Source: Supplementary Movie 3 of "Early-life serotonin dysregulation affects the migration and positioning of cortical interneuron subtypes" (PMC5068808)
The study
The authors use time-lapse imaging of embryonic cortical slices to test whether lack of serotonin transporter (SERT) function, by gene knockout or by giving pregnant dams the SERT inhibitor fluoxetine from E14.5, influences interneuron migration.

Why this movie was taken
It is one of the example recordings behind the cell tracking. It shows an E17.5 cortical slice labelled GAD65-GFP; GFP (white) marks interneurons, preferentially those from the caudal ganglionic eminence. The condition is not printed: the cyan tracks may mean fluoxetine-exposed (blue in the paper's figures), but a control slice cannot be excluded. Single panel, confocal maximum projection. Line pairs mark the marginal zone (MZ, red, top), cortical plate (CP, yellow) and intermediate zone (IZ, blue, bottom). Cyan arrowheads indicate tracked cells; cyan circles joined by lines are their track paths. The printed clock runs from 0 to 8 h. The scale bar length is not given.

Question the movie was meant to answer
How do individual labelled interneurons move within and between the MZ, CP and IZ over 8 h in this condition?

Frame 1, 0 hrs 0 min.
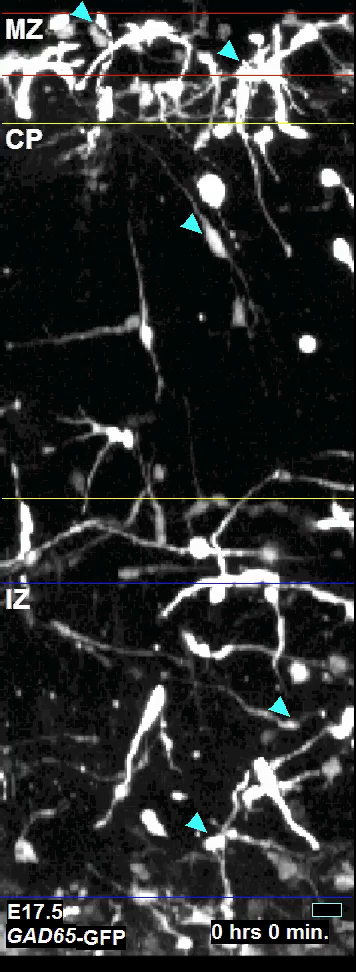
GABAergic interneurons born in the ventral forebrain, here mostly from the caudal ganglionic eminence, are settling into the late embryonic cortex. In other work, such cells enter by tangential streams in the MZ and the deep IZ, then turn radially into the CP. Each one extends and branches a leading process that samples guidance cues; the centrosome and swelling advance into it, and actomyosin and microtubule forces then pull the nucleus forward in a jump. SERT clears extracellular serotonin, so losing its function could raise serotonin receptor signalling and alter this cycle. The movie tests how cells move within and between zones, although this slice's treatment is uncertain.

At the start, GAD65-GFP cells crowd the MZ, where their branched processes overlap and some hang down into the upper CP. The CP is sparser, and several of its cells are slender and aligned radially or obliquely, including the tracked one, as expected of cells crossing between layers. In the IZ and just above it, many processes run tangentially or obliquely; one tracked cell has a long, thin process slanting up toward the CP, probably its leading process. A few CP cells look round and process-free, perhaps because they are unhealthy or their processes are too dim. One frame cannot reveal direction or speed.

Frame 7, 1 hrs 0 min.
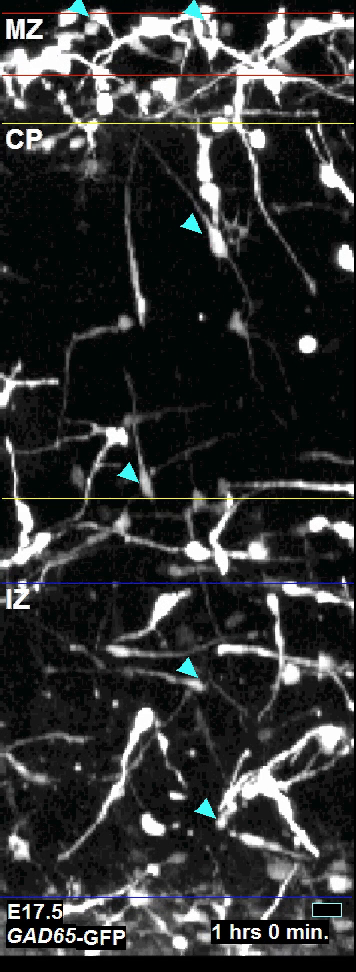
Interneuron movement here is cell by cell: some cells jump forward while their neighbours pause. In the IZ, the tracked cell slides its soma along the long process seen at the start, confirming that this leads. It advances through most of the first half hour, almost stops for about ten minutes, then jumps in the fifth ten minutes and slows again, as expected when actomyosin moves the nucleus after the leading process advances. The deeper IZ cell barely shifts while its branches remodel.

At the CP's lower border, a newly tracked cell edges into the plate behind a radial process. Higher up, a slender untracked cell loses its lower process and lengthens its upper one, probably committing to pia-directed migration. The tracked CP cell stays put, but the round cell above it stretches a thick process toward the MZ, so that one was not inert. In the MZ, one tracked cell moves sideways and pia-ward, then stalls; the other hardly moves.

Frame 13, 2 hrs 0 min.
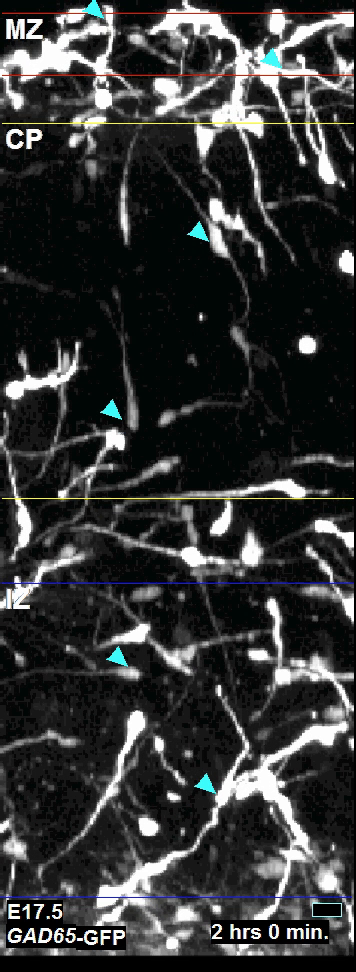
The interneurons are now on several routes at once, radial in the plate and tangential in the IZ and MZ, each cycling between pause and jump on its own schedule. The lower CP cell rests for 20 minutes, climbs quickly behind its pia-directed process over the next 20, then slows; by 2 h the tip of that process has split in two. The slender cell above it climbs more steadily, supporting the earlier guess of pia-directed migration.

In the middle of the plate, a cell with a sharply bent process keeps its soma in place until about 1 h 20, then pulls it to the bend by 1 h 40, probably through actomyosin contraction with release of rear adhesion. The process beyond the bend points toward the IZ, so this is a turn away from the pia. Beside it, a tangential process sprouts upright branches, possibly testing a radial turn.

The tracked IZ cell stays in its zone, moving almost tangentially; the deeper one stays nearly in place. One MZ cell restarts, moving sideways and deeper in steps; its neighbour stays near the pia. The upper CP cell still waits. Above it, the supposed thick process separates into two bodies, so it may have been two overlapping cells.

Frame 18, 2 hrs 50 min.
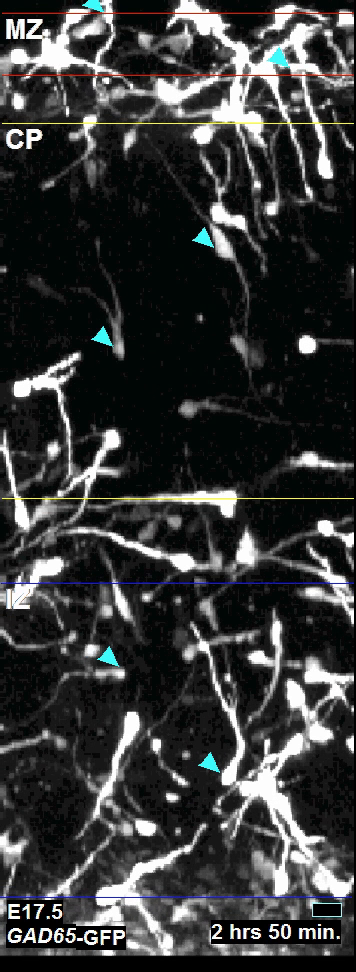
Radial traffic dominates this interval, and it runs both ways. The tracked lower CP cell jumps pia-ward in the first ten minutes although the tip of its leading process is already split, then slows as the two branches spread into a wide fork, probably sampling alternative paths before one is chosen. The slender cell above it climbs steadily to the CP/MZ border, bearing out its pia-directed course. The cell that rounded its bend in mid-plate goes the other way, sliding down its process into the lower plate by 2 h 30.

In the upper IZ, one cell lingers behind a process pointing toward the CP, then pulls its soma along it abruptly near 2 h 40. A fainter soma instead descends into the IZ along a deep-pointing process, so this zone contains ventricle-directed migration too. A tangential cell slides along the CP's lower border.

The deeper tracked IZ cell still moves little but lengthens a pia-directed process, perhaps preparing a radial move. Mid-CP, the upright branches largely give way to an oblique one; no radial turn has followed. The tracked upper CP and MZ cells barely move.

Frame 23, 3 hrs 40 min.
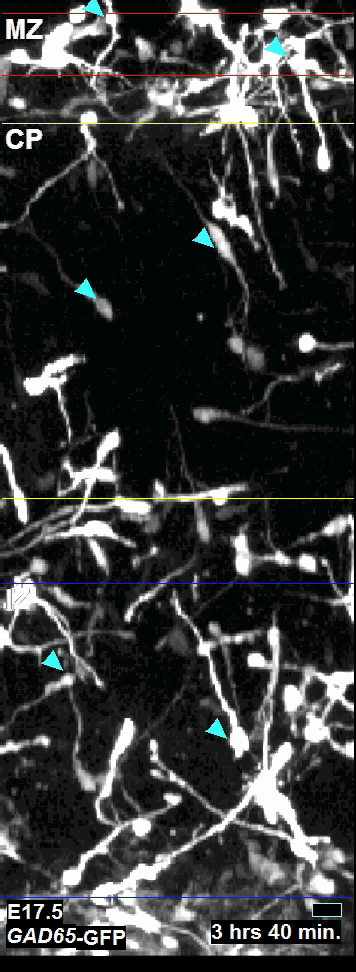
Several interneurons now turn process remodelling into movement of the cell body. The tracked CP cell advances early, pauses around 3 h 10 to 3 h 30, then moves again as its upright branch withdraws and one oblique, pia-directed process remains. This supports branch selection as its steering step. The deeper tracked IZ cell finally climbs in small steps along the process it had lengthened, bearing out the suspected radial move. The upper tracked IZ cell runs tangentially in bursts, then stops.

At the CP's lower border, the tangential signal resolves into two cells: one soma stays put while the other jumps onward along the long process, mostly between 3 h 20 and 3 h 30, as expected of an abrupt nuclear advance. Another tangential cell just below slides the same way. Two radial cells head for the plate: a spindle-shaped one leaves the IZ, and a second climbs toward the CP's lower border behind a thin process that already reaches into the plate. Deep-directed growth continues too: cells at the CP/MZ border and in the upper IZ lengthen processes downward, perhaps preparing inward migration. The upper CP cell and MZ cells barely move.

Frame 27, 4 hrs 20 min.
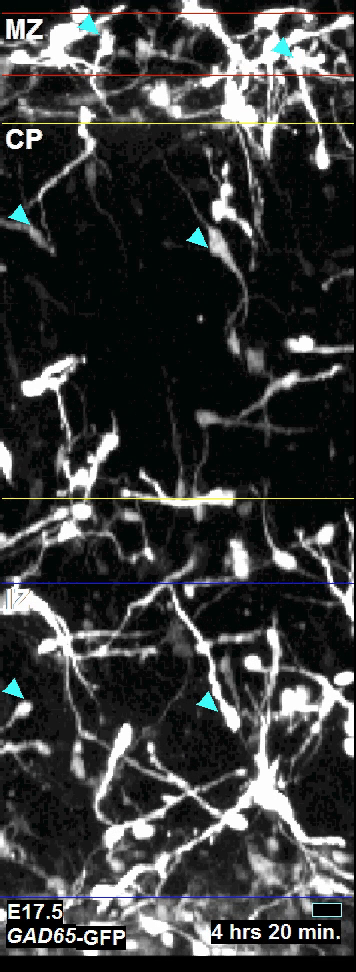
The interneurons keep choosing branches and then moving along them, and the tracked CP cell now shows the payoff: with its fork resolved, it climbs obliquely pia-ward in every ten minutes, without its earlier pauses. The upper tracked IZ cell restarts, running tangentially and slightly deeper in two bursts, while the deeper one only creeps up its process.

Radial entry into the plate begins beside them. Two thin pia-directed processes stand side by side above the CP's lower border; by 4 h 20 one soma sits just inside the plate behind its process, and the other has climbed to just below the border. Along the border, the moving tangential cell lunges along its long process between 3 h 50 and 4 h, then slows, as expected of an actomyosin-driven nuclear jump. Its neighbour just below shifts the same way, while the spindle cell that left the IZ tucks up behind it until the two cannot be told apart.

In the upper IZ, another cell moves tangentially the opposite way behind what seems to be a forked process, so traffic there is bidirectional. The deep-directed process in the upper IZ lengthens only slightly, and no soma visibly follows. One tracked MZ cell steps deeper; the other and the upper CP cell barely move.

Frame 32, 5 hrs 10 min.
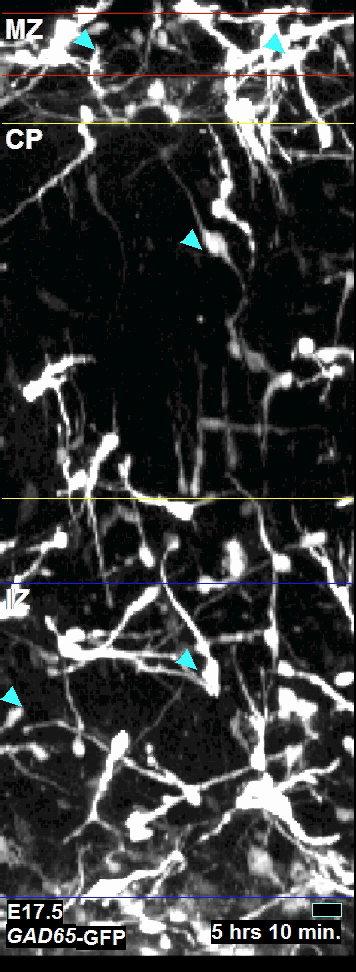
Interneurons now move both toward and away from the pia, and the deeper tracked IZ cell shows the jump cycle most clearly. It rests for ten minutes, advances up its process by 4 h 40, slows, then jumps again after 5 h; the thin tail left behind after the first advance shortens before the second, as expected if the rear retracts once its adhesions release.

At the CP's lower border, the second of the paired radial cells also brings its soma into the plate, so both stand just inside the border by about 4 h 50. A third radial process rises beside them, its soma already in the lower plate by 5 h 10. The tangential cell that had stayed put at this border now moves along its process, mostly by 4 h 50; the front bends up into the plate, possibly beginning a radial turn.

An IZ soma near the tracked one drops along a deep-pointing process, fastest between 4 h 40 and 4 h 50, adding to the evidence for ventricle-directed migration. In the upper IZ, a soma now follows what was probably the lengthened deep process, but ends beside long tangential branches, so the process did not simply fix a radial route.

The tracked climbing CP cell leaves the field sideways after 4 h 40. The upper CP cell stays put, and the MZ cells make no sustained advance.

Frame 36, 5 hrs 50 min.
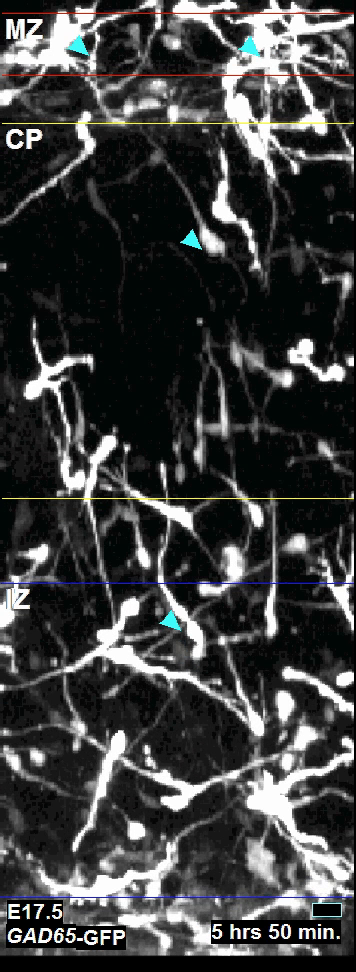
Pia-directed and ventricle-directed migration continue together, with process extension preceding soma movement. The deeper tracked IZ cell pushes its leading process past the IZ border to the CP's lower edge by 5 h 20, then just into the plate; its soma climbs behind, mainly until 5 h 30. The soma remains in the IZ, so plate entry has begun only with the process. In the lower plate, the paired radial cells pull away from the border, one ahead of the other, and the third climbs higher still, so entry is turning into sustained radial migration. Just below the CP, another radial cell climbs, mostly between 5 h 20 and 5 h 30.

In the upper IZ, a soma jumps tangentially along its branched front, increasingly in line with the branch slanting deeper, while another creeps down its oblique process. Deeper, a stationary cell loses its fork and extends one ventricle-directed process, probably stabilising a single branch.

In the lower CP, a T-shaped cell sprouts a pia-directed process, but the tangential cell at the border stalls without its suspected radial turn. One tracked MZ cell resumes sideways movement; the upper CP cell still waits. The other tracked IZ cell leaves the field sideways.

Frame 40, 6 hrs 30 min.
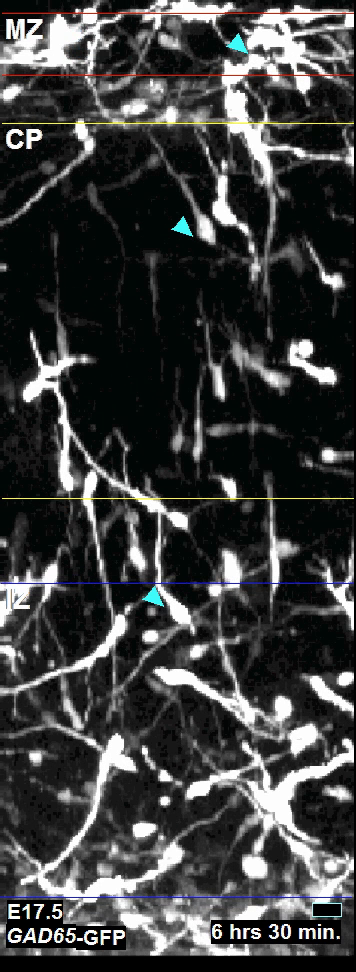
Interneurons separate process growth from soma movement most clearly here. In the deep IZ, the cell that kept one ventricle-directed process lengthens it every ten minutes while its soma stays put, supporting branch stabilisation before translocation. The tracked IZ cell shows the other phase: it pauses until 6 h 10, jumps pia-ward by 6 h 20, probably through rear actomyosin contraction, then rests just below the IZ border with a short tail.

Movement is again bidirectional. At the CP's lower border, a soma slides backward out of the lower plate along a process reaching into the IZ, coming to straddle the border by 6 h 30, while in the upper IZ the tangential cell slides along its deeper-slanting branch, slowing late. The stalled border cell's process now appears to curve up into the plate, reviving the suspected radial turn, although overlap with the T-shaped cell's lower process could mimic this.

The long-waiting upper CP cell finally creeps pia-ward behind its radial process. One MZ cell shifts slightly sideways; the other barely moves.

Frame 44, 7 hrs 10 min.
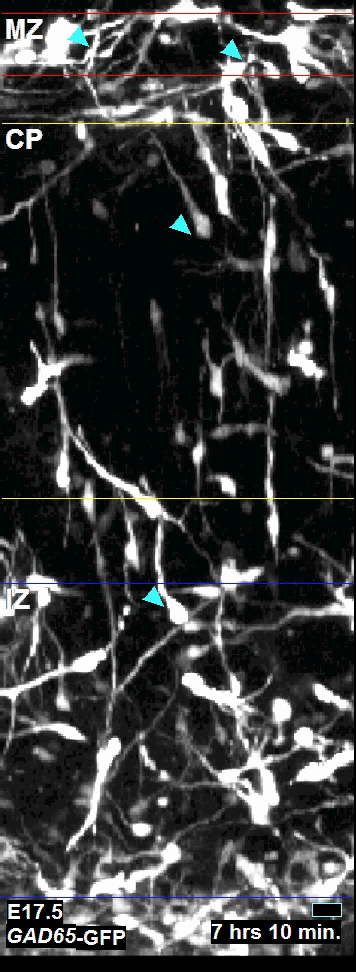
Interneurons now pass each other along the radial axis. In the upper CP, a soma enters a deep-directed process from the CP/MZ border and descends most clearly after 6 h 50, while a cell nearby elongates deeper too; this strengthens the earlier suggestion of inward migration. Almost directly below, another cell steadily extends its process up the plate, and its soma climbs to just below the CP's lower border by 7 h 10. They may share a radial glial route, which is unlabelled here.

The stalled border cell restarts after 6 h 50 and advances along its curved process to the CP border, supporting the suspected radial turn. Deeper, the star-shaped IZ cluster separates into several cells as one withdraws its rear and moves tangentially.

The ventricle-directed process in the deep IZ shortens, especially after 7 h, with little soma advance, so its earlier growth had not ensured translocation. The tracked IZ, CP and MZ cells mostly rest.

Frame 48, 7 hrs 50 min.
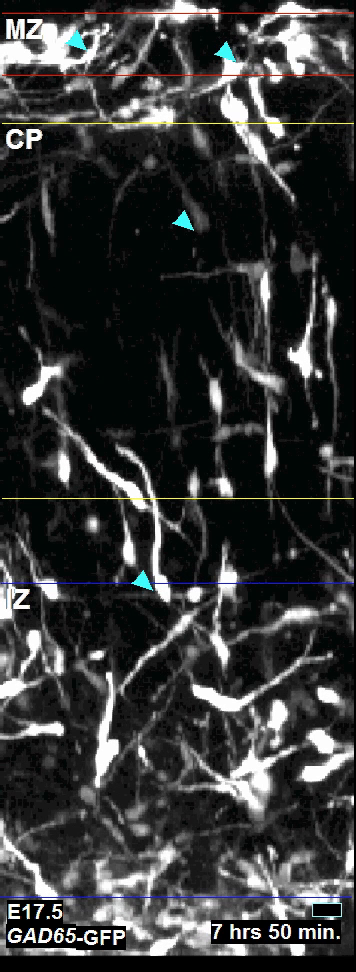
The deep IZ interneuron reverses its polarity: its ventricle-directed process keeps shortening while a stout pia-directed one emerges by 7 h 20 and lengthens every ten minutes. The soma barely moves, so the cell is probably rebuilding its leading edge through microtubule growth and opposite-end withdrawal before translocating. Its earlier deep process was therefore not a stable choice of direction.

The tracked IZ cell drives its leading process further into the plate from 7 h 30; its soma then follows, mostly in the last 20 minutes, reaching the IZ border. The radial climber below the CP carries its soma into the plate, and the border cell edges inward along its oblique process. Mid-plate, a compact cell grows a long pia-directed process.

Deep-directed traffic persists. The inward migrant from the CP/MZ border keeps sliding down its process into the upper half of the plate, while a neighbour next to the tracked CP cell shifts back toward that border and dims. After 7 h 30 a soma slides down an oblique upper-IZ process. At the CP's lower border, the soma that had backed onto the line lies just outside the plate by 7 h 30, rounded, dim and losing its deep process, so it has left the plate without visibly migrating on. The upper tracked CP cell fades, possibly leaving focus, and the MZ cells mostly rest.

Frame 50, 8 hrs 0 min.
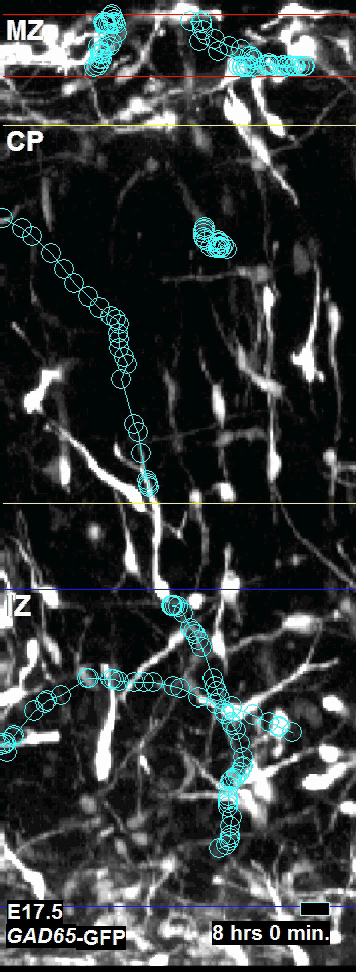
The interneurons end the recording as they began, each in its own phase of the extend-and-pull cycle. In the upper IZ, a tangential cell pulls its soma along its forked leading process, leaving a thinned rear with a separate swelling, as expected of actomyosin contraction before tail release. Beside it, one soma climbs while another slides deeper along its oblique process. The repolarised deep IZ cell extends its pia-directed process slightly and shortens its other end, with little soma advance. The tracked IZ cell straddles its border while its leading tip forks in the plate, probably sampling routes again.

The completed tracks, where spacing reports speed, show pauses broken by jumps: one radial IZ climb, one tangential IZ run, one radial-then-oblique CP climb, one nearly confined CP cell and MZ cells that stay in their layer. Without a confirmed treatment or matched control, this slice cannot show a SERT effect.

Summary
GAD65-GFP interneurons migrate by extending and branching a leading process, then moving the soma along it. In other work, actomyosin contraction behind the nucleus, helped by microtubules, drives that step [PMC4396449]; here only its shape and timing are visible. Cells cycled independently. One tracked IZ cell ran tangentially in bursts and left the field by 5 h 50. The deeper one remodelled for almost 3 h, then climbed in jumps, touched the plate with its leading process by 5 h 40, extended it well inside after 7 h 30 and brought its soma to the upper IZ border by 8 h. The tracked lower CP cell entered the plate, climbed, split its leading tip by 2 h, kept a wide fork until about 3 h 20, then advanced obliquely until it left the field after 4 h 40. The upper CP cell stayed nearly confined. The MZ cells moved sideways or in depth within their layer. Untracked cells moved both toward and away from the pia; from about 4 h 20 several radial cells entered the lower plate. Such two-way radial traffic is also known from other cortical slices [PMC1950908].

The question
The movie answers this partly. Within zones, the tracks in the 8 h frame clearly show pauses and jumps: tangential and radial in the IZ, radial then oblique in the CP, and confined to the layer in the MZ. Between zones, the tracks say less. The lower CP cell crossed into the plate from the band above the IZ by 1 h; no tracked soma completed an IZ-to-CP crossing, and the IZ climber (2 h 50, 5 h 10, 6 h 30, 8 h) only approached the plate. Untracked somata show exchange both ways: a pair entered the plate between about 4 h 20 and 4 h 50 (compare 4 h 20 with 5 h 10), another by 7 h 50, and one straddled the border at 6 h 30 and had left by 7 h 30. The paper's two other tracked slices carry the same cyan marks, so track colour does not reveal treatment. Few tracked cells, field exits, projected depth and unlabelled treatment prevent any conclusion about fluoxetine or SERT; matched slices are needed.

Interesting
First, a deep IZ cell grew a ventricle-directed process until 6 h 30, withdrew it, and built a pia-directed one by 7 h 20, with little soma movement. It may re-polarise before translocating. I am fairly sure of the remodelling, though a thin process from the CP border overlaps it in projection, and less sure of its purpose. In other work the nucleus moves toward the centrosome [PMC10695954]; imaging the centrosome with a membrane marker would test whether it swaps sides first.

Second, the climbing CP cell moved about three times faster after its fork resolved than while its branches were widely spread. Branch competition may limit speed, yet the cell made its largest jump at 2 h to 2 h 10 with its tip already split, so a fork alone does not stop it. One cell makes this tentative; correlate fork width and lifetime with soma speed in many cells, and perturb branching, for example through doublecortin, whose loss causes hyper-branching [PMC4396449].

Third, radially aligned signal in the middle and lower plate rose about fourfold, mostly after 4 h 20, while tangential signal did not rise; the paper's other slices showed no such sustained rise. This fits the radial cells seen entering, so it is not just brighter GFP. I am fairly sure of the change, unsure of its cause: a wave of entry along radial glia is possible, but focal drift could bring more cells into view. Three-dimensional counts with labelled glia would help.

